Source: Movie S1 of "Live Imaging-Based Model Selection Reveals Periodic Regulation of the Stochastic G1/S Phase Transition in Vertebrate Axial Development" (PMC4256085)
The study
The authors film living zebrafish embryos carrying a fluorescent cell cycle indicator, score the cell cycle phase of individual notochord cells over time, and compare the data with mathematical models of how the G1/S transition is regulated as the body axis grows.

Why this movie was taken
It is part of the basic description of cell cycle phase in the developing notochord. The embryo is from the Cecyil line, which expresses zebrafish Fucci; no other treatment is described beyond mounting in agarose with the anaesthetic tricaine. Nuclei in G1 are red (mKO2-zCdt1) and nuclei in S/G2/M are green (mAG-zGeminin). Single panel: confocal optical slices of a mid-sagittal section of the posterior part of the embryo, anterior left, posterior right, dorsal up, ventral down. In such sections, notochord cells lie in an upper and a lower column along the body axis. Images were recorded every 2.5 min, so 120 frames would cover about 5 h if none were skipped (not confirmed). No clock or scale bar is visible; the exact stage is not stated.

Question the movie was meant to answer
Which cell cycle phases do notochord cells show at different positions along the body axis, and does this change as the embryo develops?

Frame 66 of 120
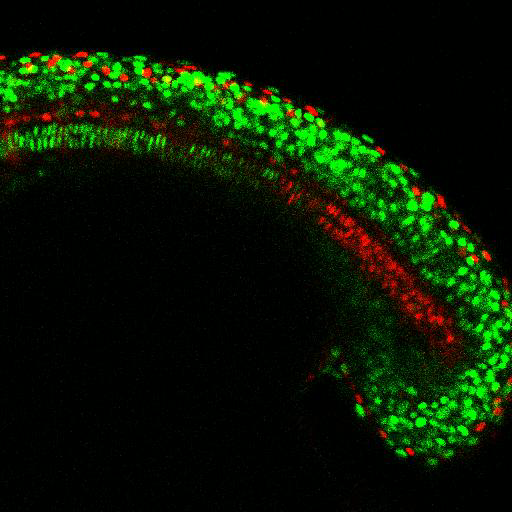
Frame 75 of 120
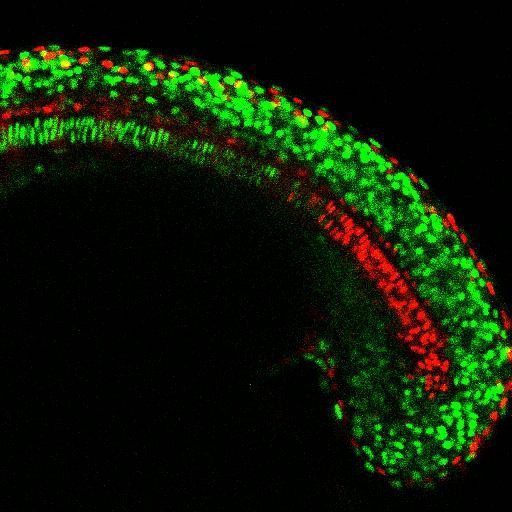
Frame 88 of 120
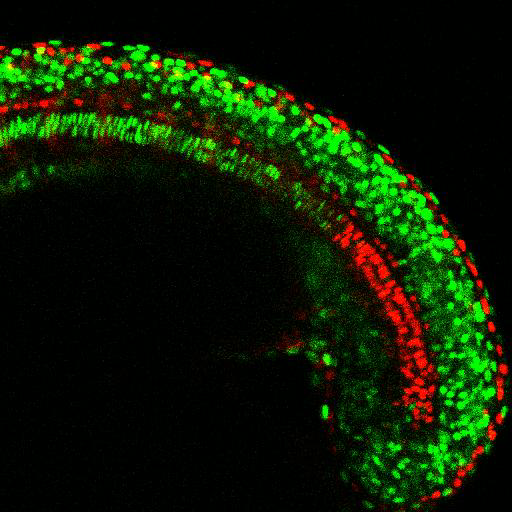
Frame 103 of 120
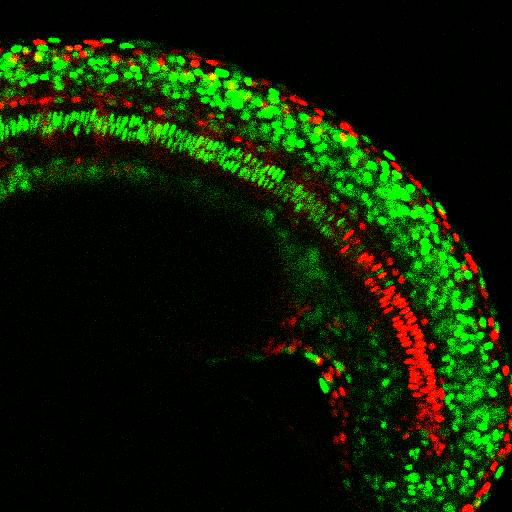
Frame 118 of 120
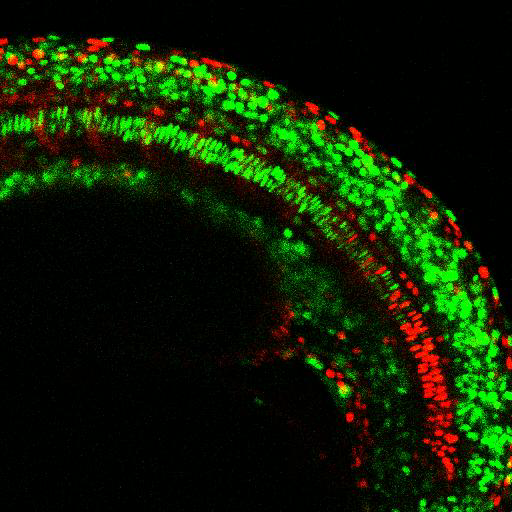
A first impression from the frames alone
S-phase entry may advance in blocks of neighbouring cells, as if pulsed, rather than as a smooth wave. Seen: the stack does not grade evenly toward the tail. In frames 69-75 a dense bright anterior stretch gives way to a sparser group. By frames 92-99 there appear to be a bright anterior stretch, a second bright block with a fairly distinct posterior limit, then a dim stretch before the Cdt1-positive rod. A cluster at the end of the second block stays nearly fixed while cells behind it switch. Inference: if geminin level partly reports time since S-phase entry, steps in level suggest cohorts entering in bursts with quieter periods between them. Random entry whose probability rises and falls over time would give blocks with mixed borders. Established: zebrafish somites form rhythmically, about every 30 min at 28.5 C, so a segmentation-linked rhythm is one candidate. Curvature, uneven depth and chance clustering could also make blocks, and no period was measured here.

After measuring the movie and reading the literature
Notochord cells enter S phase in blocks
In one filmed zebrafish tail, notochord cells start copying their DNA in uneven neighbouring groups rather than in a perfectly even sweep; the source paper already published this as its main conclusion, and the regular rhythm it proposes is not shown by the one tracked embryo supplied as a movie.

As the zebrafish tail grows, new notochord cells wait in G1 (red) and then enter S phase (green) from front to back. The first reader saw the green stack advance in blocks and suggested pulsed entry, perhaps tied to somite formation.

What is untested comes first. No clock reporter, mutant or z-stack is available, so cause and depth cannot be checked. Tests for a time period, a maximum step and upper-lower synchrony were not significant in the tracked embryo.

The blocks are visible. After straightening the notochord, Geminin brightness falls in three tissue-fixed steps in this one embryo. Mean onset is frame 56, 76 and 93 in three successive blocks, and 114 in the part of the fourth that had switched (28 of 80 columns). The blocks are not clean: onset varies by up to 9.5 frames (SD) inside one and drifts by about 7 frames across another. Contrast fades across the first step (3.1 to 1.1). Across the second it falls from 7.4 but stalls near 2, so timing explains most of the pattern, perhaps not all. The neural tube shows no matching step, a coarse control.

The paper's binarized movie gives entry times for 100 cells of one embryo, possibly the same one. A model with free block boundaries fits better than a constant-speed random wave (0 of 122 simulations as good, for 3 to 9 blocks; not significant for 1 or 2). It is negative on the paper's continuous simulation and finds the blocks in its periodic one. Boundaries fall after cells 10, 21 and 35, so blocks are unequal. Regular 16-cell windows fit 14.8 log units worse than a continuous wave, and 8- and 12-cell windows also fit worse; an earlier result to the contrary came from a poor fit. Uneven cohorts are therefore supported in this embryo. A smooth wave of changing speed was not tested and remains possible.

None of this is a new discovery. The source paper's title and main conclusion are periodic regulation of the stochastic G1/S transition at double the somite period. It plots step-wise fronts in three embryos, compares continuous and periodic models and draws the cohort scheme. Papers found by search concern notochord growth or spine segmentation.

What remains is a caution: the one tracked embryo supplied as a movie shows irregular cohorts, while the paper's rhythm rests on front intervals pooled from three. Per-cell entry times from all embryos, and a clock mutant, would decide.

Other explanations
1. Smooth wave of varying speed, or correlated timing between neighbours: not separated from cohorts, because my null has constant speed and no model with smoothly changing speed was run. About 25%. 2. Strictly periodic two-somite (16-cell) windows, the paper's choice. For: lowest KL distance over three pooled embryos (Fig 6) and window counts that rise and fall over 60 min or more (Figs 3C, S2, S3). Against: in sample 1, 16-cell windows fit 14.8 log units worse than a continuous wave, and 0 of 110 simulations of that model did as badly; 8- and 12-cell windows also fit worse, by 10.3 and 2.4. A plain continuous model is not a good fit either: only 1 of 102 continuous simulations gave regular windows so small a disadvantage. About 10% as a strict rhythm in this embryo; the pooled data are not refuted. 3. Chance clumps in a constant-speed random wave: 0 of 122; below 5%. 4. Depth, curvature or slice change as main cause: argued against by fading contrast, but the 287 px contrast stops fading at about 2, so a partial share is possible; below 5% as the main cause, since the tracked-cell result uses the colour crossing point.

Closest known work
PMC4256085 (the source, opened): same tissue, movie and conclusion. It uses binary states and front intervals, pools three embryos and selects a 60-min rhythm; I use Geminin level in one embryo and entry times in one tracked embryo, and find irregular blocks. What is left as new is only that caution and the Geminin-level readout. PMC8327291 (opened by keyword; no cell-cycle passage matched): notochord growth and axis elongation. PMC5962341 and PMC9170247 (abstracts only): notochord sheath segmentation and Notch fate patterning, not S-phase timing. The paper's ref 48, the earlier Cecyil study, was not returned by search and not read.

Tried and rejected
Periodogram, maximum-step and upper-lower correlation on S2: not significant; of the three, only upper-lower correlation detected the periodic control S4 (p 0.009), so the other two have low power. First regular-window likelihood suggested that 8-12 cells beat continuous by 6; its continuous fit was poorly optimised, and a better fit reversed this (continuous 346.6, 12 cells 349.0, 8 cells 356.9, 16 cells 361.4; the periodic fits used a coarse search). Front position per frame was set by isolated red nuclei and by my axis interpolation, so no period was taken from it. Autocorrelation did not resolve nuclear pitch, so pixel blocks were not converted to cells. Whether S2 is the same embryo as S1 was not established. Seven S2 cells are scored green only at the last time point; I treated them as not yet switched. A smoothly varying-speed null was not run.

